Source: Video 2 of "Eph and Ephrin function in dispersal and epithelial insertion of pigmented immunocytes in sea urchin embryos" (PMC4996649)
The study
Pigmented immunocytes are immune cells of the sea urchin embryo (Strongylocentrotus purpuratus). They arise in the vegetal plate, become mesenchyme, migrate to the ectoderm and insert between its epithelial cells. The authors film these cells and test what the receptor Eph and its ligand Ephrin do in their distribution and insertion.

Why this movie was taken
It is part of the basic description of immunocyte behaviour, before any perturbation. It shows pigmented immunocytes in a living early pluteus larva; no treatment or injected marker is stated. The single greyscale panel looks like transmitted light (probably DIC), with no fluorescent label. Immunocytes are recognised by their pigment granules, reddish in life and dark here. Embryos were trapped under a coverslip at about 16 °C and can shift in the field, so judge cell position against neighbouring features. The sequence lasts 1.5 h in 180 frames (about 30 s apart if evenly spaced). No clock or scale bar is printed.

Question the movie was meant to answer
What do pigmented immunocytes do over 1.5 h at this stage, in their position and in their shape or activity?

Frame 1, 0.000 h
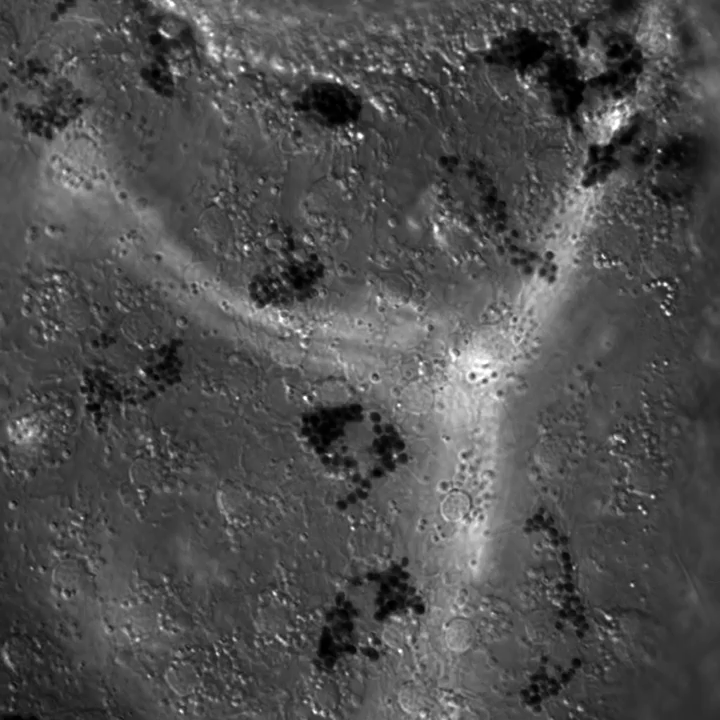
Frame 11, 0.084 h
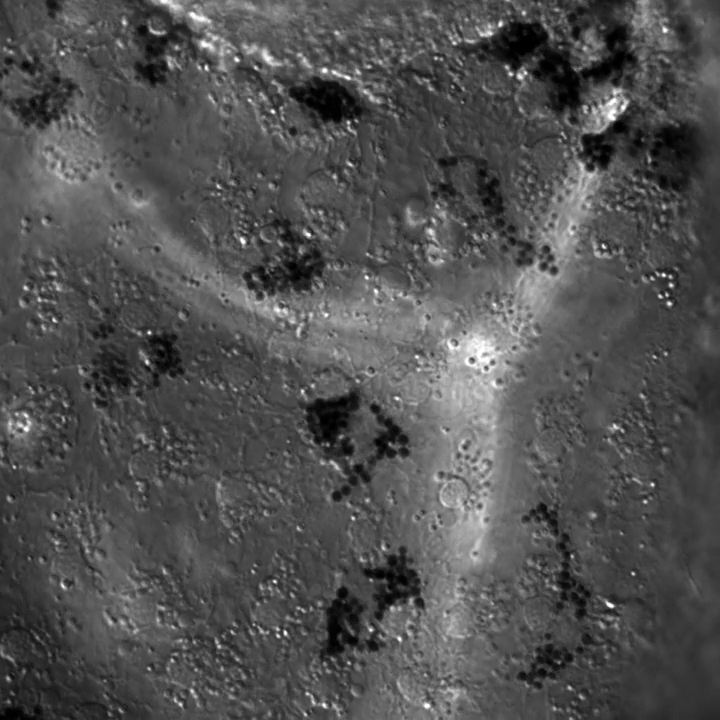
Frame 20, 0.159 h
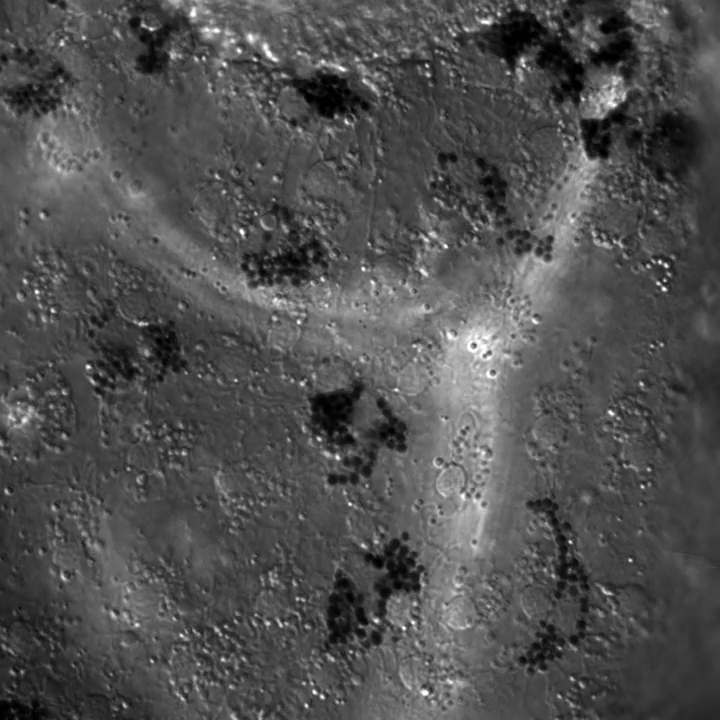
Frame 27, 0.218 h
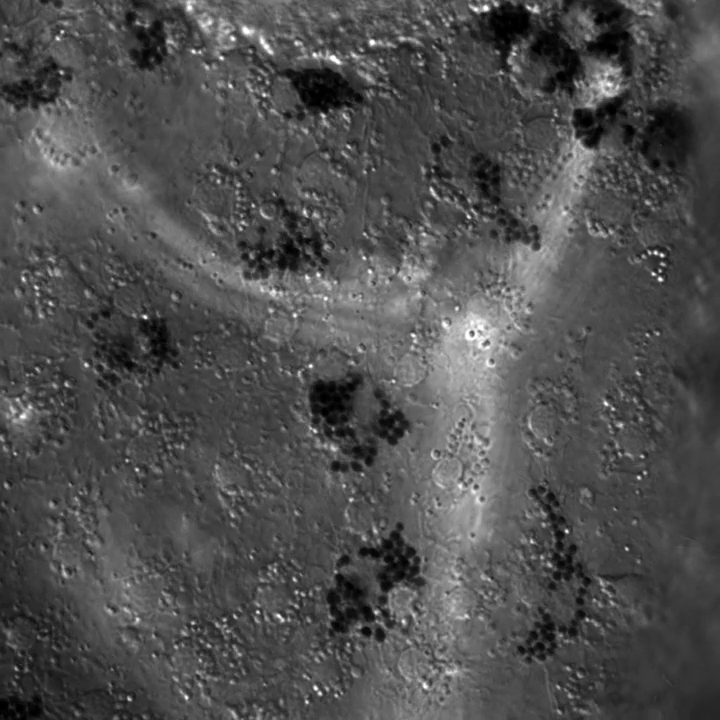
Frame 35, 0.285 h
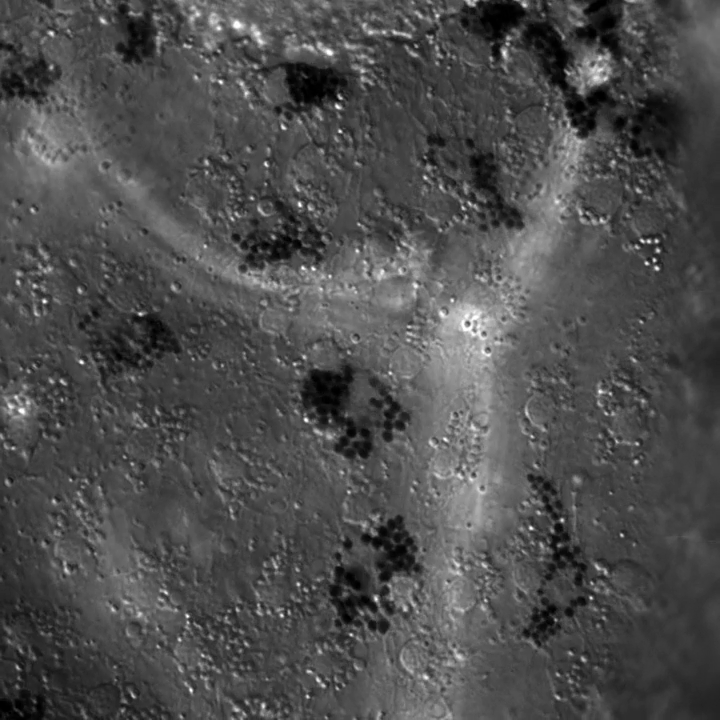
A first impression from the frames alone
One immunocyte shortens lastingly from a long chain to a small ring while its neighbours cycle reversibly. Frames: the granule field starts as a long chain with a separate terminal cluster, opens and closes loops, shortens at both ends (fastest about frames 126-149), and ends as a ring less than half its first length that does not re-extend by frame 180. Nearby immunocytes return to earlier layouts; this one does not. Inference: it may be changing state, for example withdrawing processes, rounding before relocating, or leaving the epithelium. It may instead only recall granules inside an unchanged cell outline.

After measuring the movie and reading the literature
A resident pigment cell gathers in its granules
Over 90 minutes one immune cell in a sea urchin larva's skin drew a long string of pigment granules into a small ring without moving away, and two of the five neighbours measured also shortened without recovering, though less.

What cannot be decided comes first. The finding suggests a change of state, such as withdrawing processes or leaving the epithelium. That needs a membrane label and longer filming; this movie has neither. What follows concerns pigment granules in six cells of one larva.

The collapse of the lower-right cell is real. With drift removed, its granule field shortens from 190 to 88 px, at every threshold tried, and its hull shrinks by 64%. Both tips retreat by 50-57 px while the centroid moves about 10 px. Two fast phases, frames 1-30 and 126-149, are separated by a slow one, and the last 15 minutes are flat. Local sharpness rises and pigment area falls by only about 16%; tissue contraction is about 4-8%; no frames repeat. The lower cluster joins the chain by frames 12-20 and stays joined, so a second cell is unlikely.

The contrast with neighbours is not real as stated. Of six cells, three shorten without recovering and two shorten and re-extend; the sixth ends longer. The focal cell alone loses more than half its length. Two of the three shortening cells, the left one and the two-lobed neighbour, lose some sharpness and 20-25% of their pigment area, so their shortening may be partly focus. The focal cell is the extreme of a varied set, and 'lasting' means a 15-minute plateau.

The likeliest explanation is ordinary remodelling of a resident dendritic cell, its arms drawn in around a stationary body. Arm retraction is inferred. Granule recall inside an unchanged outline remains a serious rival, since the field narrows in one direction without widening in the other, and thin lines beyond the tips cannot be assigned to any cell. Emigration is unsupported: the cell does not relocate or lose focus. In published work, stellate-to-round change with departure follows bacterial challenge. Division is possible because pigment cells can be in cycle, but none is seen. Light or mounting could be a trigger; the first phase overlaps the early drift, and no control exists.

The source paper reports that these cells stay active and undisplaced. Its fixed larvae show long-armed and compact cells together, so the end form is within normal range. None of the figures opened follows one cell's shape over time. Other movies neither repeat nor refute it: 0 of 4 could test it. What is left as new is one measured case of a known kind of activity.

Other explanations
The first three are exclusive of the best explanation; the fourth is a trigger, compatible with any.
1. Granule recall inside an unchanged outline, chromatophore-like, about 25%. For: minor axis does not widen; thin lines remain beyond both tips, though their owner is unclear. Against: nothing direct; the outline is unseen. Video 4 does not decide it, since its red channel is undefined and was mostly below threshold.
2. Start of immune-type rounding before leaving the ectoderm, about 7%. For: stellate-to-round change accompanies departure under bacterial challenge. Against: no relocation, no focus loss, only 15 min of ring, no stated challenge.
3. Rounding before division, about 3%. For: larval pigment cells can be in cycle. Against: the clear centre persists and no division is seen.
4. Mounting stress, light or relaxation as trigger, untested. For: the first fast phase overlaps the early 68 px drift, and no condition without illumination or coverslip exists. Against: the second phase falls when drift is small, and neighbours change in opposite directions.
5. Artefact (tissue contraction, focus, splice) or two cells, together about 5%. Against: checks.

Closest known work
Nearest: PMC4996649 (source, opened), the same movie, reporting cells active but stationary. Left as new: the measured one-way loss of half the granule-field length in one cell, in place.
PMC5660111 (opened): pigment cells are motile and surveillance-like even in quiescent larvae, and go from stellate to round under Vibrio. Same shape direction; differs in challenge and relocation.
PMC5457136 (opened): a subset rounds, leaves the ectoderm and goes to the gut on Vibrio exposure. Same differences.
PMC6971090 (opened): scores pigment-cell rounding after V. lentus.
PMC7455242 (opened): 34% of pigment cells from gastrula to early larva in S-phase; bears only on rival 3.
Ch Ho et al. 2016, cited by these, was not found or opened. Searches for light-responsive urchin chromatophores found nothing relevant, so chromatophore-like recall may well be described in literature I could not reach.

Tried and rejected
Cell F could not be measured: dark specks enter its ROI and the length jumps; by eye it stays compact. G is contaminated by border pigment in later frames. Granule counting was dropped: peaks fall from 36 to 24 as granules overlap, so granule loss is not excluded by count, only made unlikely by pigment area. Video 8 segmentation mixes cell and background, so my by-eye impression of shape change there is not counted. The Video 4 red-channel measure failed. Lines beyond the tips could not be assigned to the cell. No absolute scale is used because none is printed.

